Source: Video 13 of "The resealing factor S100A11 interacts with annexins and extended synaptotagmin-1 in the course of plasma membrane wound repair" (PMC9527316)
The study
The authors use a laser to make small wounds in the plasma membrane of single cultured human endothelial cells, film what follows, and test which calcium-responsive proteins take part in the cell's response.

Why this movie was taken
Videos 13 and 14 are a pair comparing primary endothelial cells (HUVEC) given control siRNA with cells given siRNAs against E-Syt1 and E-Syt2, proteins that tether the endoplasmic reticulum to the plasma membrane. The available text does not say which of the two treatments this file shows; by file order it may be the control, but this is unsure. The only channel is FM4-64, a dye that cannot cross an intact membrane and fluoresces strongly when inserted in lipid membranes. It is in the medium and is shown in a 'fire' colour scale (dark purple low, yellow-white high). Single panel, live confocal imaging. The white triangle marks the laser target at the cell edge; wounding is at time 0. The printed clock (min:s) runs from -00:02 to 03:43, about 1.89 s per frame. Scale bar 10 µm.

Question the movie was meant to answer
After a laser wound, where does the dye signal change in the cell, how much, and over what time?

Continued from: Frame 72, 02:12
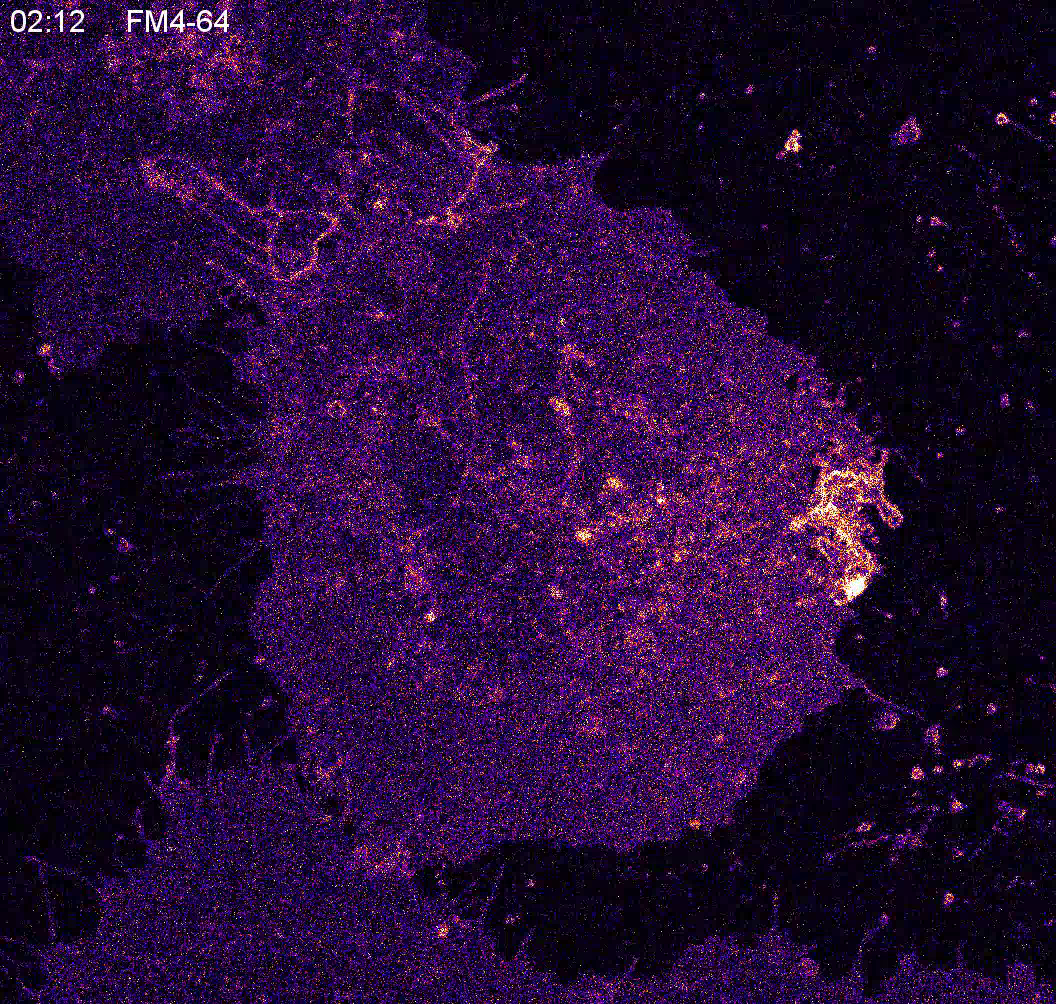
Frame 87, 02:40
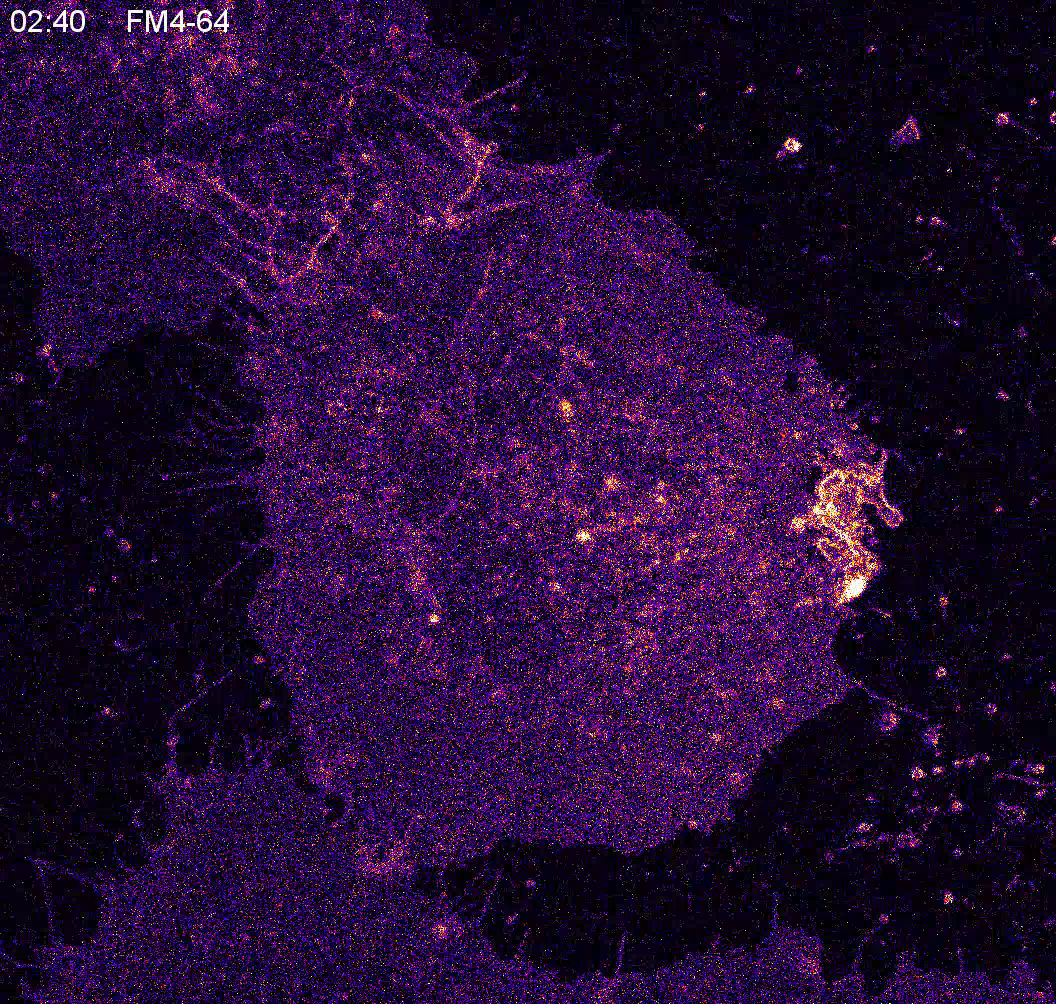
The wounded cell has settled into a near-steady state: its total FM4-64 is flat, and the membrane gathered beside the breach has almost stopped rearranging. The wound-side haze continues to dim slowly while the far cytoplasm is level or gains very slightly, so the inward gradient keeps flattening. With more than a minute and a half of steady total signal, resealing is the best explanation, although a small leak hidden by the clipped wound spot remains possible.

Deeper puncta barely move, but the one that had dimmed regains much of its brightness by 02:40. Return of an organelle or surface fold to the focal plane would explain this without new uptake.

The ridged mass keeps its overall footprint and its looped protrusion, while its inner strands shift only slightly. There is no clear sign that the cell is internalizing or shedding this membrane yet.

The faint curved lines deep in the cell waver and partly fade, so shallow surface folds or focus changes fit better than progressive labelling of an internal membrane. Away from the wound, lines at the upper contact rearrange modestly, probably ordinary movement of overlapping cell edges.

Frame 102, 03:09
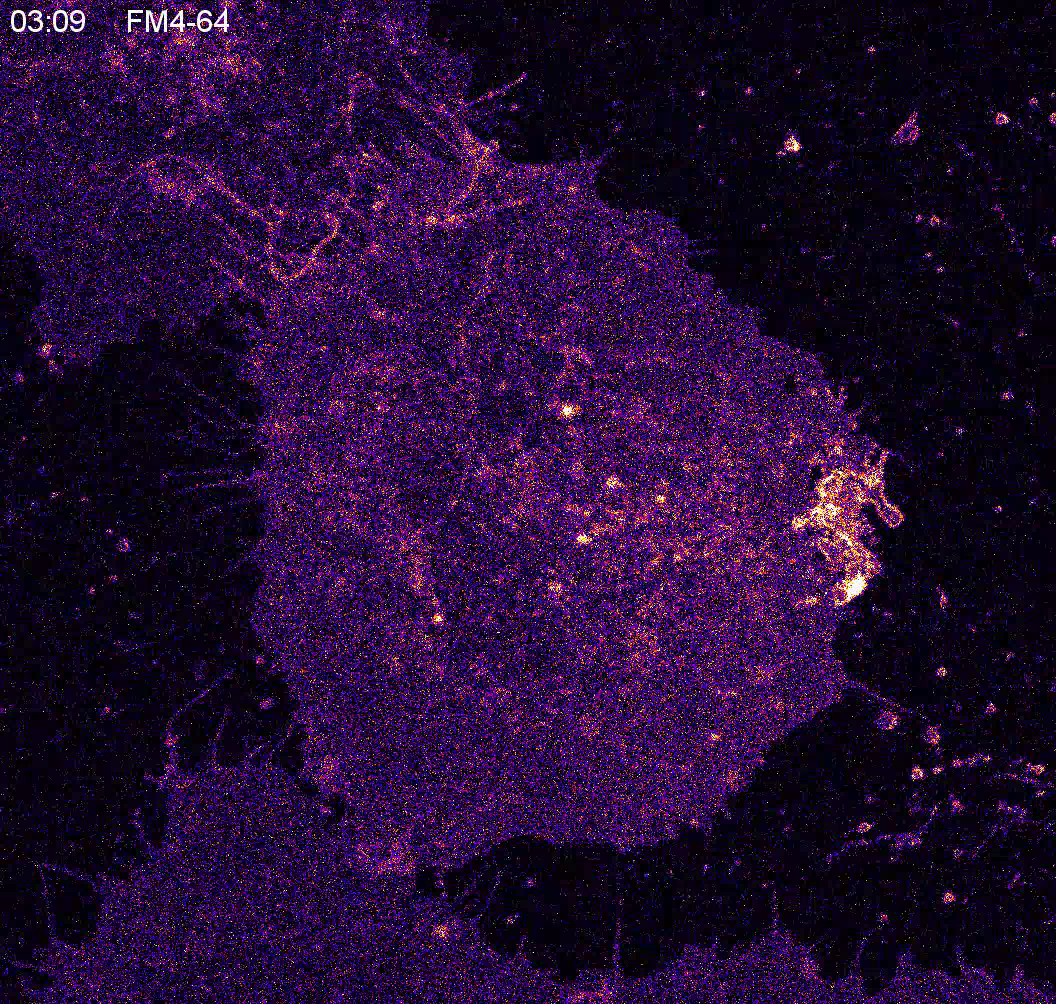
The wounded cell holds its total FM4-64 constant. The wound-side haze is still slowly dimming, and parts of the far cytoplasm may be gaining a little, so the dye already inside is probably still evening out. About two minutes without net gain agrees with a closed membrane, although the saturated wound spot could still conceal a small leak.

The gathered membrane keeps its footprint and looped protrusion, while its ridges shift by no more than about a micrometre and a few small dark gaps persist at its inner, upper side. The cell has probably finished most of the rearrangement that shaped this membrane, and no part of it is seen leaving as vesicles or being shed.

Deeper in, the punctum that dimmed and began to recover before 02:40 is fully bright by about 02:50 and stays so, slightly above its level before the dip, while the others hold steady. Because it has been lit since shortly after wounding, an organelle returning to focus is more likely than new uptake. The faint curved lines waver without progressively brightening, which again favours shallow surface folds or focus changes.

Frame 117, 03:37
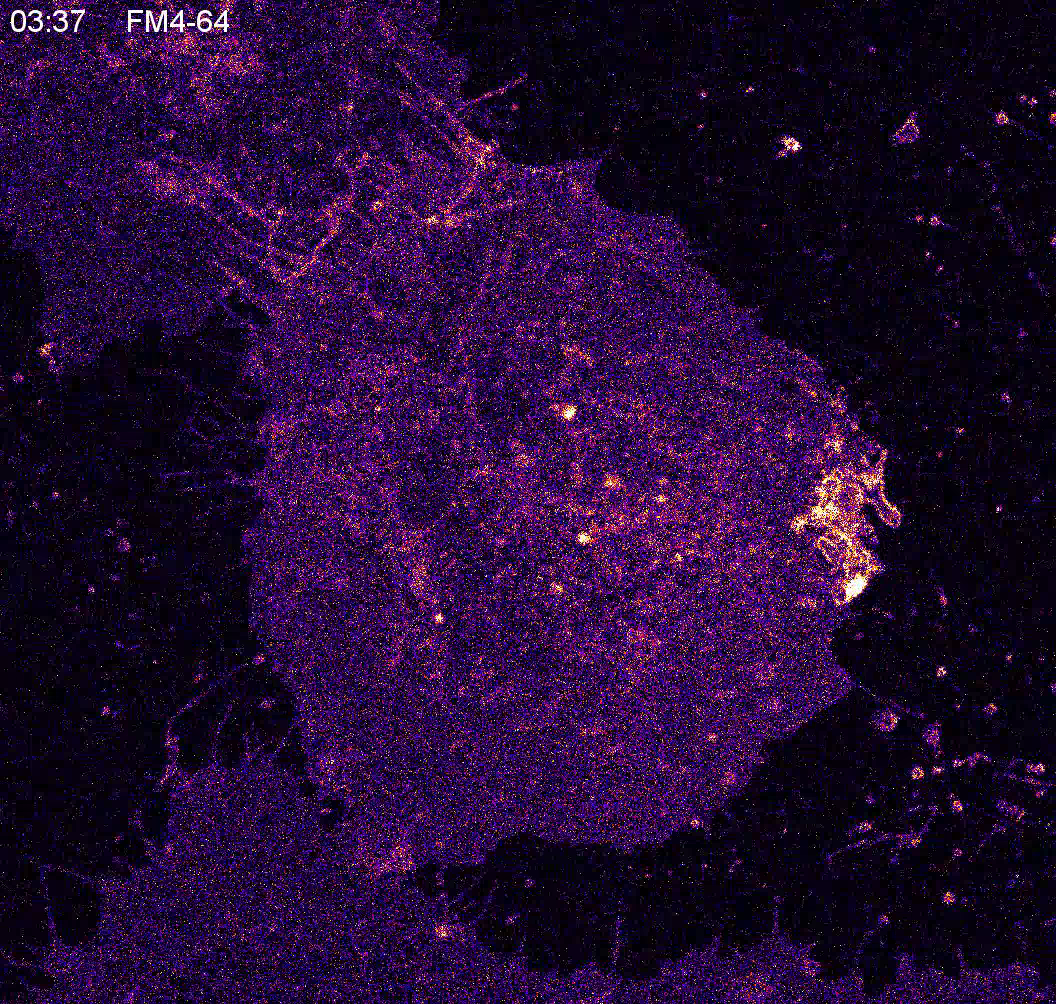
The wounded cell ends the interval with its total FM4-64 unchanged, still brightest at the breach and graded inward, but the gradient is much shallower than at its 00:09–00:22 peak. The cytoplasm within 10–15 µm of the wound has lost about a third of its peak signal, while the cytoplasm 30–50 µm away now stands roughly 40% above its early low, most of that gained before 02:12. More than two and a half minutes with almost no net uptake makes resealing the best reading, probably largely achieved within the first minute. The clipped wound spot still leaves room for a small leak, and without the paired movie the plateau cannot show whether E-Syts matter.

The gathered membrane keeps its footprint and looped protrusion. The small oval with a dimmer centre in its lower strands, already visible around 02:40, is outlined clearly again; slight refocusing or small fold movements would produce this. No vesicle is seen leaving it. The small dark gap just inside the upper margin disappears by 03:37, consistent with lamella covering a cell-free space.

Deeper puncta stay in place and show no steady brightening in this interval.

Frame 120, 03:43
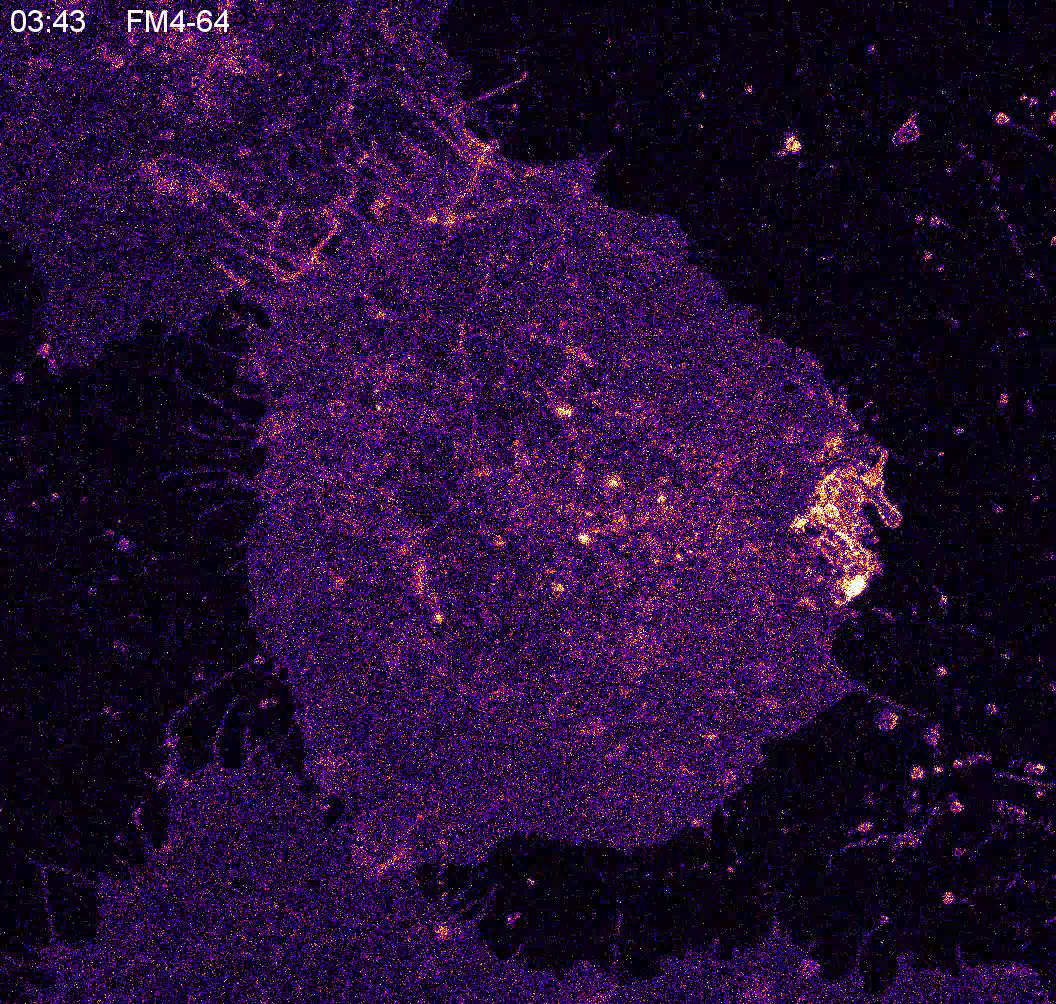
The wounded cell does not measurably change its FM4-64 load over these last six seconds. The dye remains most concentrated at the breach and graded inward, with no further gain on the far side in this short interval. The total has now been nearly flat for almost three minutes, so a resealed membrane remains the best reading, although the saturated wound spot could still hide a small leak.

The gathered membrane keeps its footprint and looped protrusion, and the small oval in its lower strands varies in sharpness from frame to frame, as slight focus changes would cause. The brightest deep punctum dims by about a fifth between 03:39 and 03:43 while the others hold steady, as expected if a single organelle or surface fold shifts in the optical section.

The cell therefore ends with a lasting, local membrane scar that it has not visibly shed or internalized, and with a share of the early dye spread through the rest of its cytoplasm or surface. This movie alone cannot say whether E-Syts contributed.

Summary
The plasma membrane keeps FM4-64 on the cell's outer face; a breach lets dye reach internal membranes, and resealing should stop net uptake. Before wounding (-00:02) the endothelial cell was dim and even. At 00:01 a saturated spot marked the target and a grainy signal already reached about 15 µm inward. Total signal rose steeply until about 00:22–00:30, then stayed nearly flat to 03:43. The dye inside kept moving: the wound-side cytoplasm peaked by about 00:17 and declined, while the deep and far cytoplasm brightened from about 00:22, mostly before 02:12. A few isolated puncta lit up far from the wound by 00:05. The wound-side edge sent out filopodia that peaked near 00:30 and were mostly withdrawn by 01:43.

From about 01:02, labelled membrane beside the breach sharpened into thick ridges, probably folded plasma membrane. This scar of roughly 12 by 8 µm then changed little, with no visible shedding or internalization. The cell probably resealed within the first minute, though a small leak under the saturated spot cannot be excluded.

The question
Largely answered for this cell. Where: FM4-64 rises first at the target (00:01), then across the wound-side cytoplasm (half-strength limit about 16 µm at 00:03–00:09), and later over the whole cell. How much, judged only from displayed brightness: the cell's total rises by roughly two-thirds once the neighbours' early dimming is allowed for. The zone 10–15 µm from the wound then loses about a third of its peak, while the zone 30–50 µm away gains about 40% over its early low. When: about 90% of the rise is over by 00:22–00:30 and net uptake has stopped by about 01:00. The end of summed FM-dye accumulation is a standard mark of repair (PMC4942495). For comparison, the same study's wounded wild-type cell without free calcium (Video 4) is still gaining at 03:43, after about doubling, whereas its wild-type cell in calcium (Video 3) gains only about 10%. The present cell takes up more than the latter, but stops. The wound spot is clipped, one optical section cannot separate dye entry from membrane folding or added membrane, and one cell of unknown siRNA treatment cannot show any E-Syt effect.

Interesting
1. Dye spreads through the cell for over a minute after net uptake ends. FM dyes move in and out of bilayers, and the pace also suits diffusion along connected membrane such as the ER. The redistribution is clear, its route is not. Bleach a patch of ER or surface during the spread, add a non-permeant quencher to remove surface dye, and image z-stacks with an ER marker.

2. Compact puncta switch on by 00:05, 23–29 µm from the wound and ahead of the bright haze. Calcium-triggered exocytosis of Weibel-Palade bodies or lysosomes could open them to dye; capture by an organelle or focus could too. Timing is certain, identity a guess. Film tagged Weibel-Palade bodies and lysosomes with calcium imaging.

3. Filopodia burst from the wound-side margin by 00:22, then withdraw, while the scar forms mainly to one side of the wound. Both are clear; their causes are not. Local calcium may drive actin assembly, and cortical tension or adhesion may place the scar, although wounded HeLa cells show actin without added myosin II (PMC6636100). Film actin and myosin reporters, and inhibit formins, Arp2/3 and myosin II, allowing for failed resealing.

